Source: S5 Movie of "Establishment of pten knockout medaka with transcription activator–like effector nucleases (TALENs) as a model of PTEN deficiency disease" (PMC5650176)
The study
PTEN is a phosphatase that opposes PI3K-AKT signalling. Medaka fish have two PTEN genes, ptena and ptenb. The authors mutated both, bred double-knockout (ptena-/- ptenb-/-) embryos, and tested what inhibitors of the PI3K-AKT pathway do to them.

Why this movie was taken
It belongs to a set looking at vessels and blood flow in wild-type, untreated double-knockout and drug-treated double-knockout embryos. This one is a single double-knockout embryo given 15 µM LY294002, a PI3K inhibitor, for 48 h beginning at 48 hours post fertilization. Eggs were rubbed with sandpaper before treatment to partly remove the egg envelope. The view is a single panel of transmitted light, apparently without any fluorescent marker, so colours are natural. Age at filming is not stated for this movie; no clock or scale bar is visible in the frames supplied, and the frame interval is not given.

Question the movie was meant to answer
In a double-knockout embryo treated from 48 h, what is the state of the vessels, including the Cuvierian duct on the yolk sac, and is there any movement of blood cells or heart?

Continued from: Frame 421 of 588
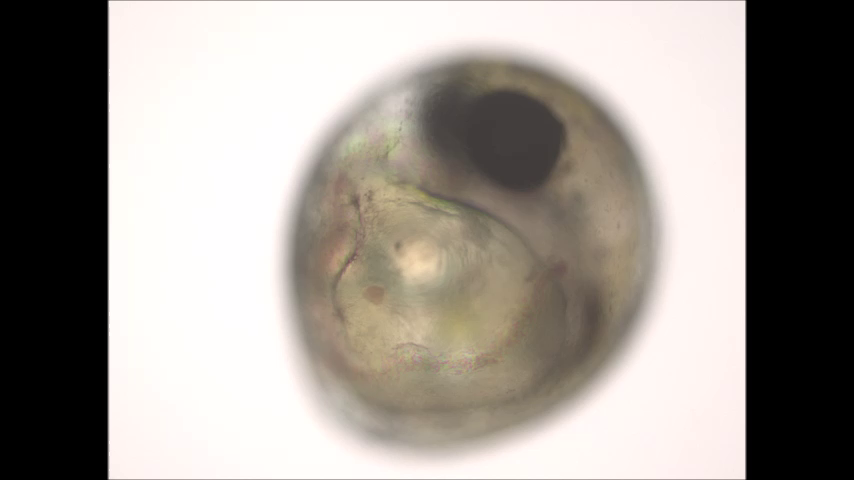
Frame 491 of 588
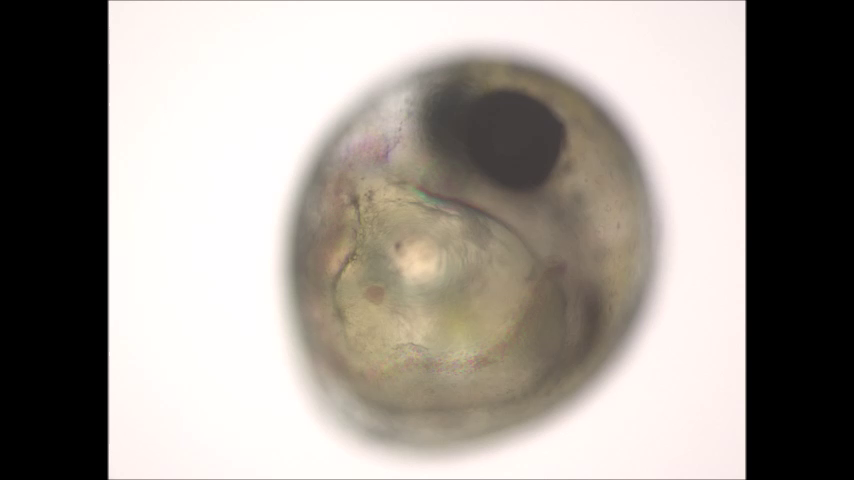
The embryo's heart passes through a further part of its cycle: the tissue in front of the head darkens, the track and streak lighten, and then the heart pales in the next exposure of the sequence. The yolk margin keeps roughly the same polarity, with a change of hue. The parts do not move together because they occupy different phases of the beat, and each keeps the same order as in earlier cycles. The paling of the streak is therefore consistent with blood leaving that limb toward the heart, although no cells are resolved in it.

Blood cells in the far yolk band are rearranged again while the yolk and body keep their texture. The patch behind the eye turns browner in place, which is unreliable. The patch beside the oil droplet is unchanged.

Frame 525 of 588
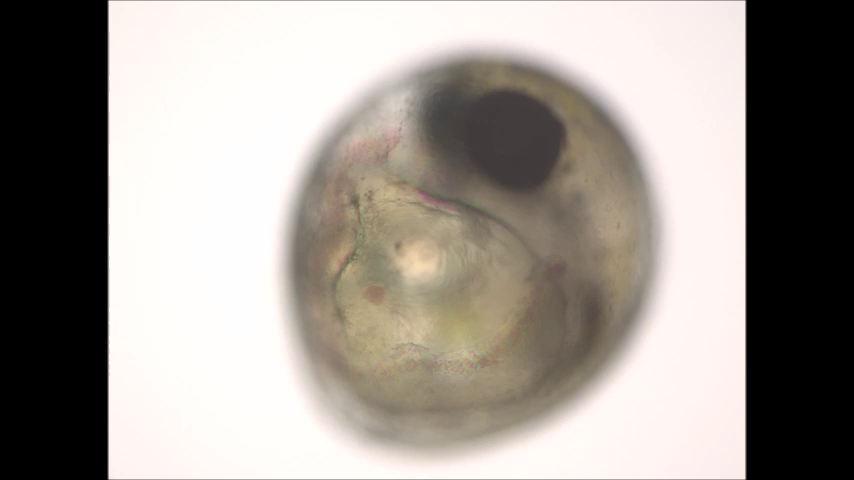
The embryo's heart once more reaches the point at which it pulls on the yolk surface. The tissue in front of the head loses the tint of its previous phase, then brightens in the next exposure, while the margin's fringe returns with opposite polarity and the pigmented track gains one. This repeats the pairing of frames 225 and 379 at nearly the same spacing, so the heart's rhythm has stayed regular as far as this sampling can tell.

The grains along the far yolk edge are replaced as before, which means that blood cells still pass through the vessel. The patch behind the eye reddens in place, too unsteadily to mean filling, and the patch beside the oil droplet stays fixed. The track keeps its calibre.

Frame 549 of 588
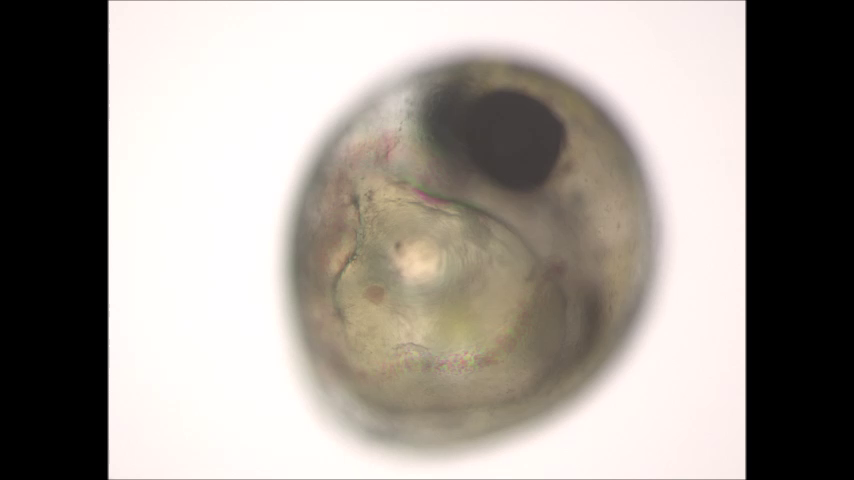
The embryo's heart stays within one part of its recorded cycle: the tissue in front of the head remains bright beside its dark strand and the yolk margin keeps its fringe, while the pigmented track gradually loses its own. The track lies farther from the heart, along the vessel, and turned before or after the margin in earlier cycles too, so the separation fits differing phases of one heartbeat and does not require unrelated pulls.

Blood cells along the far yolk edge change places strongly; about half of the grain pattern is new, and the central part of the band is the most conspicuous. The smooth yolk and the patch beside the oil droplet keep their texture. Blood is therefore still moving through the yolk vessel late in the movie, although a single cell cannot be followed between exposures.

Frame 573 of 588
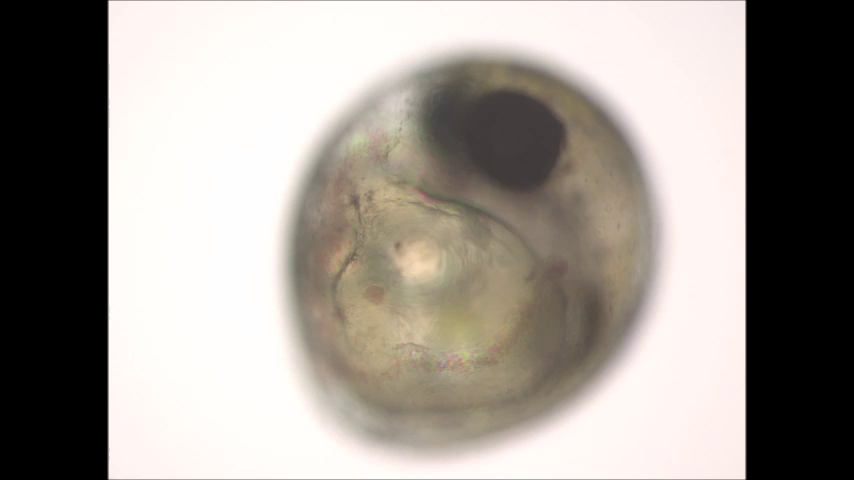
The embryo's heart pales again in the outer part of the tissue in front of the head, for the fourth time in this exposure after frames 103, 273 and 421. The yolk margin's fringe shrinks and the area of the track darkens over the same stretch, as before. The heart has thus kept a repeating beat for the length of the movie, with the tissue nearest it moving in step and the eye's edge still.

The grains of the far yolk band are replaced more completely than in most intervals, and the surrounding tissue is unchanged, so blood cells are still being carried. The average shift along the band has kept the same sense throughout: from behind the head, around the yolk, toward the side that leads up to the heart. The patch beside the oil droplet stays fixed and is not part of this stream.

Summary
The heart normally pumps blood through the body, and the Cuvierian ducts (common cardinal veins) carry it from the embryo's veins across the yolk back to the heart [PMC6603046]. Without PTEN, PIP3 accumulates and AKT is overactivated; LY294002 lowers PIP3 production to counter this. In this treated double-knockout embryo the heart beats and blood cells move in a vessel on the yolk.

The tissue in front of the head pales and darkens in a repeating cycle (paling in the same exposure near frames 103, 273, 421 and 573), and the yolk margin and pigmented track move with it while the eye stays still. The camera takes its colours in sequence, so motion shows as tints and fringes, as in the wild-type heart. The recorded cycle of about 156 frames is a strobe effect: successive exposures catch the beat about a third of a cycle apart. A beat of about 21 frames fits best, with about 13 as an alternative.

A curved band runs from behind the head around the far yolk edge, and then up beside the pigmented track to the heart. Its grains, probably blood cells, are replaced between exposures while other texture is preserved. They shift along the band by about a tenth of an eye diameter per exposure, in the same sense throughout.

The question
The movie answers it largely yes. A vessel with the course of a Cuvierian duct is present and open in its visible part, blood cells move through it toward the heart side, and the heart beats. The pigmented track probably marks the duct's wall near the heart; there the vessel pulses, but cells are not resolved. The heart rate cannot be given because the frame interval is unknown, and the movie does not show whether circulation in the trunk or head is complete. The untreated double-knockout movie of this set shows dark pooled blood on the yolk and no comparable moving band that I could separate from shifts of the whole embryo. The contrast fits rescue by LY294002, but it rests on single embryos.

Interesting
1. The heart and the streak beside the pigmented track change in opposite senses (frames 103, 273, 421). Blood may gather in the inflow limb while a chamber is empty. Confidence is moderate. High-speed imaging with an erythrocyte reporter would show whether blood enters with each beat or partly flows back.

2. Flow and heartbeat are separable. A medaka versican mutant has a beating heart but no vascular lumen or blood flow [PMC6603046], and in zebrafish pten mutants LY294002 suppresses excess vessel growth [PMC3759335]. Moving cells here imply an open lumen, so treatment may have allowed endothelial cells to form a tube, or this embryo may have been mildly affected. An endothelial reporter in treated and untreated siblings would distinguish these.

3. The compact patch beside the oil droplet never moves, and a similar fixed spot is present in the wild-type embryo. It may be a pigment cell or another normal structure rather than pooled blood. I am confident that it is stationary, but not of its identity. Haemoglobin staining would settle it.

